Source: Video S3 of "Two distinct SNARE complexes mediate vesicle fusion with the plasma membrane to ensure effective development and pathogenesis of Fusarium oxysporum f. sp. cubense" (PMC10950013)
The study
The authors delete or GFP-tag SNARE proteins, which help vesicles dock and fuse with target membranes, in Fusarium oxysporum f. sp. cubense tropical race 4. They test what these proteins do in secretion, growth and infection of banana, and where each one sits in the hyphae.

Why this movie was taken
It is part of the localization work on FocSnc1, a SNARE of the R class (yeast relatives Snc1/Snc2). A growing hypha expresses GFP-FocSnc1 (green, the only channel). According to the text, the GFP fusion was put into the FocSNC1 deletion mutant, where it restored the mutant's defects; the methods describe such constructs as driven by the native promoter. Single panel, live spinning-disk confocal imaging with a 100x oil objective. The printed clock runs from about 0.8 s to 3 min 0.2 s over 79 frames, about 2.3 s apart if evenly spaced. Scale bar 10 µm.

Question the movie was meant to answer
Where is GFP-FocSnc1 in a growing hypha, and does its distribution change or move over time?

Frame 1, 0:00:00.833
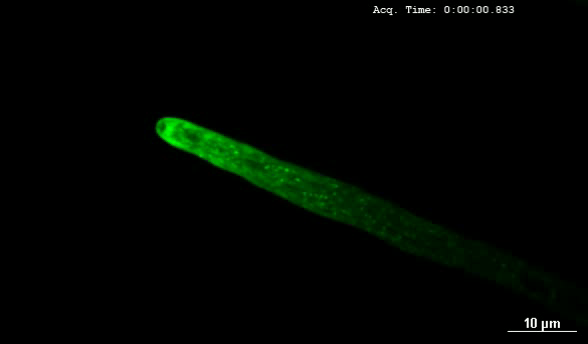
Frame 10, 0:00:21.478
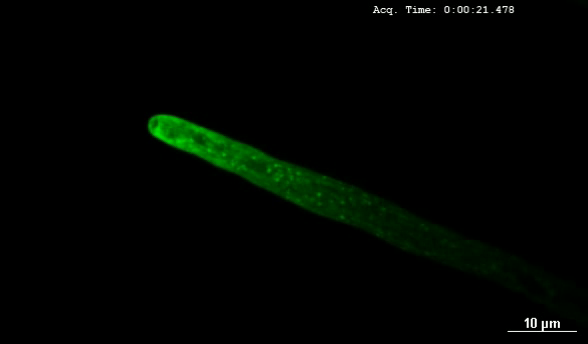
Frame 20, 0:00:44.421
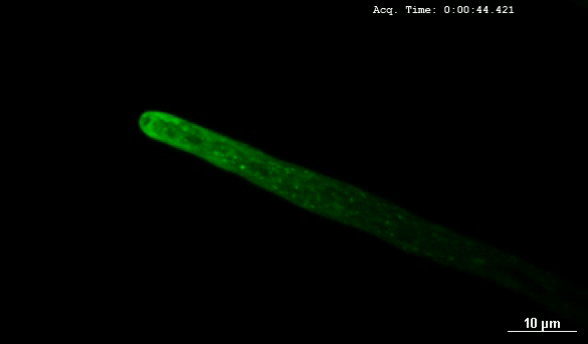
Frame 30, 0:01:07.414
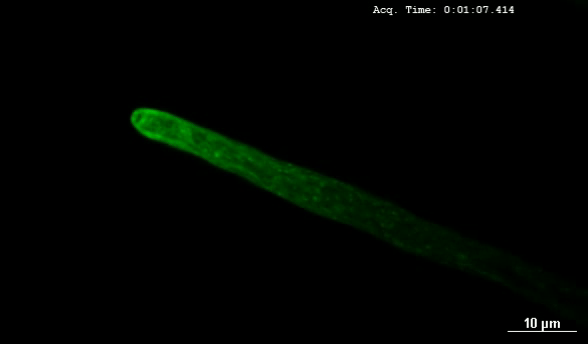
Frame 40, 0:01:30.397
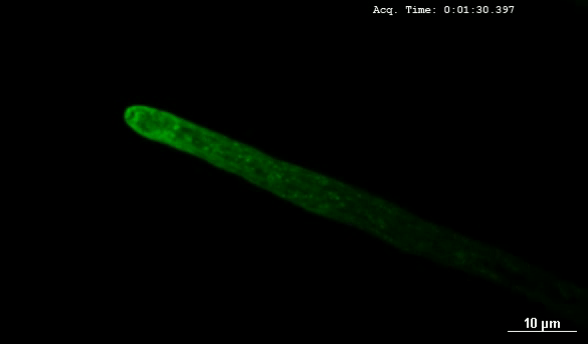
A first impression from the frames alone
A tip-anchored area poor in FocSnc1 inside the vesicle supply region. The frames show a dim area of roughly 1 µm keeping its place behind the dome while the tip advances several µm, and a FocSnc1 crescent repeatedly sharpens and weakens behind it. In some frames (about 27 to 30) the dim area may contain or be split by a faint spot, at the limit of resolution. Established: filamentous fungi can have layered Spitzenkörper, with different vesicle classes in core and shell, and Snc1 relatives are often reported enriched there. A core lacking this R-SNARE would suggest that one vesicle class uses another fusion protein, or that the core is rich in non-membrane material. An organelle passively left behind is unlikely because the area follows the tip.

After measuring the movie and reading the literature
A growing fungal tip with a hollow centre
In the one hypha filmed, a spot about a micrometre behind the growing tip holds little of the vesicle-fusion protein Snc1 and rides forward with the tip; the paper's still images show a similar hole, once also in a membrane dye, so it may be the core of the known vesicle cluster rather than something special to Snc1.

Hyphae grow by fusing secretory vesicles that gather near the tip in a cluster, the Spitzenkörper. Snc1 sits on such vesicles. Does this movie show a Snc1-poor spot inside the cluster?

What cannot be settled comes first. No core marker, z-stack or electron micrograph exists, so the spot's identity is untested. The one marker available, FM4-64 in Fig 6d, went against a Snc1-specific reading: the dye is low there too.

The spot itself is real in the single hypha filmed. In 48 of 48 frames from 3 to 50 the axial signal falls by at least 17%, on average 24-29%, about 1 µm behind the apex, between the membrane and a crescent near 1.7 µm. The tip advanced 5.8 µm and the spot kept its place, while another dark region fell behind roughly one for one. The search window limits how far the minimum could retreat, but it stayed away from the limit and the kymograph band is continuous. Width and edge sharpness were steady.

Several measurements count against a simple reading. A stricter test, requiring the spot to be darker than its surroundings in every direction, gives 13-35% in sampled frames up to 37 but fails at frames 39 and 41 and in most of 53-63. After frame 50 the dip fades and only partly returns, as a bright apical spot forms and extension slows from about 3.7 to 1.6 µm/min; time, bleaching and speed change together. FocSso1, in its one tip movie, has a weaker dip too, so part of the effect may belong to any membrane-labelled tip. The faint internal spot was not resolved.

The paper prints the hole without describing it: by eye, 2 of 2 GFP-FocSnc1 growing tips show it (Fig 6d; Fig S12A). FM4-64 shows it in Fig 6d, but not evidently in Figs 2b and 6b at whole-figure size, so 1 of 3.

The nearest opened work is a Neurospora review: chitin synthases, YPT-1 and actin in the Spitzenkörper core, SEC-4 and exocyst subunits outside. Trichoderma Snc1 rides on Sec4 vesicles, so a Snc1 shell around a core is expected by analogy. FoGyp5 already avoids the Spitzenkörper in this fungus. What may be new is the Snc1-poor hole in this species, and even that is uncertain because I could not check the layer of Neurospora SYN-1.

Verdict: observation confirmed in one movie. A layered core is the best explanation (about 60%); geometry (20%) and a vacuole (12%) remain. That a different fusion protein works in the core is unsupported.

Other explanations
Probabilities with the leading explanation sum to about 100%.
1. Within the 60%: core filled with vesicles using another R-SNARE (first reader's stronger reading), about 10%. For: Neurospora has separate vesicle classes. Against: FM4-64 is low too. Untested: marker of such vesicles.
2. Geometry: less-labelled cytoplasm between a bright membrane and a bright crescent, about 20%. For: size near resolution; some dip in the FocSso1 tip; stricter enclosure test fails at some frames. Against: in many frames darker than all directions by 13-35%, and visible as a discrete hole in stills. Untested: z-stack.
3. Small vacuole or other organelle carried with the tip, about 12%. For: vacuoles are dark in older cells (Fig S12B). Against: no bright FM4-64 rim in Fig 6d; position fixed for about 110 s while another dark area falls behind.
4. The true Spitzenkörper is the later bright apical spot, and the gap is cytoplasm behind it, about 5%. For: bright spot at about 0.6 µm in frames 56-79. Against: it appears as the gap fades.
5. Noise, compression, drift or focus artefact, about 3%. Against: 48 of 48 frames, steady width and edges, independent stills.

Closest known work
Nearest: PMC7389182 (opened), Neurospora review. Same: layered Spitzenkörper with secretory-vesicle proteins (SEC-4, YPT-31, EXO-70/84, glucan synthase) in the outer layer and chitin synthases, YPT-1, actin in the core. Differs: other species; SYN-1-GFP is shown (Fig 4H) but I did not see the panel or find its layer described, so a direct Snc1 precedent may exist. Left as possibly new: only the Snc1-poor apical hole in this Fusarium and its persistence over 5.8 µm of growth in one hypha.
PMC9410047 (opened): same fungus; FoGyp5-GFP lies around but not in the Spitzenkörper, FoSec4 partly overlaps. Differs: a GAP, and FM4-64 was bright at the centre.
PMC12704382 (opened): Botrytis; rounder vesicle clusters in faster hyphae; chitin synthase, no hollow in passages read.
PMC12069525 (opened): Trichoderma Snc1 apical and on Sec4 vesicles; no hollow in passages read.
PMC10252874 (opened): Snc1 review; Aspergillus oryzae relative predominantly in the Spitzenkörper; no hollow in passages read.
PMC3265482 (opened): formin BNI-1 in the core, BUD-6 excluded from the Spitzenkörper.

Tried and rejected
First crop missed the tip; redone. The two-dimensional ray test jumped between minima around frame 39 and after 51, and is reported as evidence against a fully enclosed gap there. An organelle left behind is rejected by the tip-frame kymograph. Defocus is not supported by width or edges, but an axial shift of the core after frame 50 cannot be excluded. Internal spot unresolved. FocSso1 as a negative control failed to be clean. Fig 6d bleed-through at the apex cannot be excluded, though the flanks differ between channels. Searches found no open report of a Snc1-poor core; absence is weak because older Neurospora and Aspergillus papers were not reached. Figures could only be viewed, not measured.

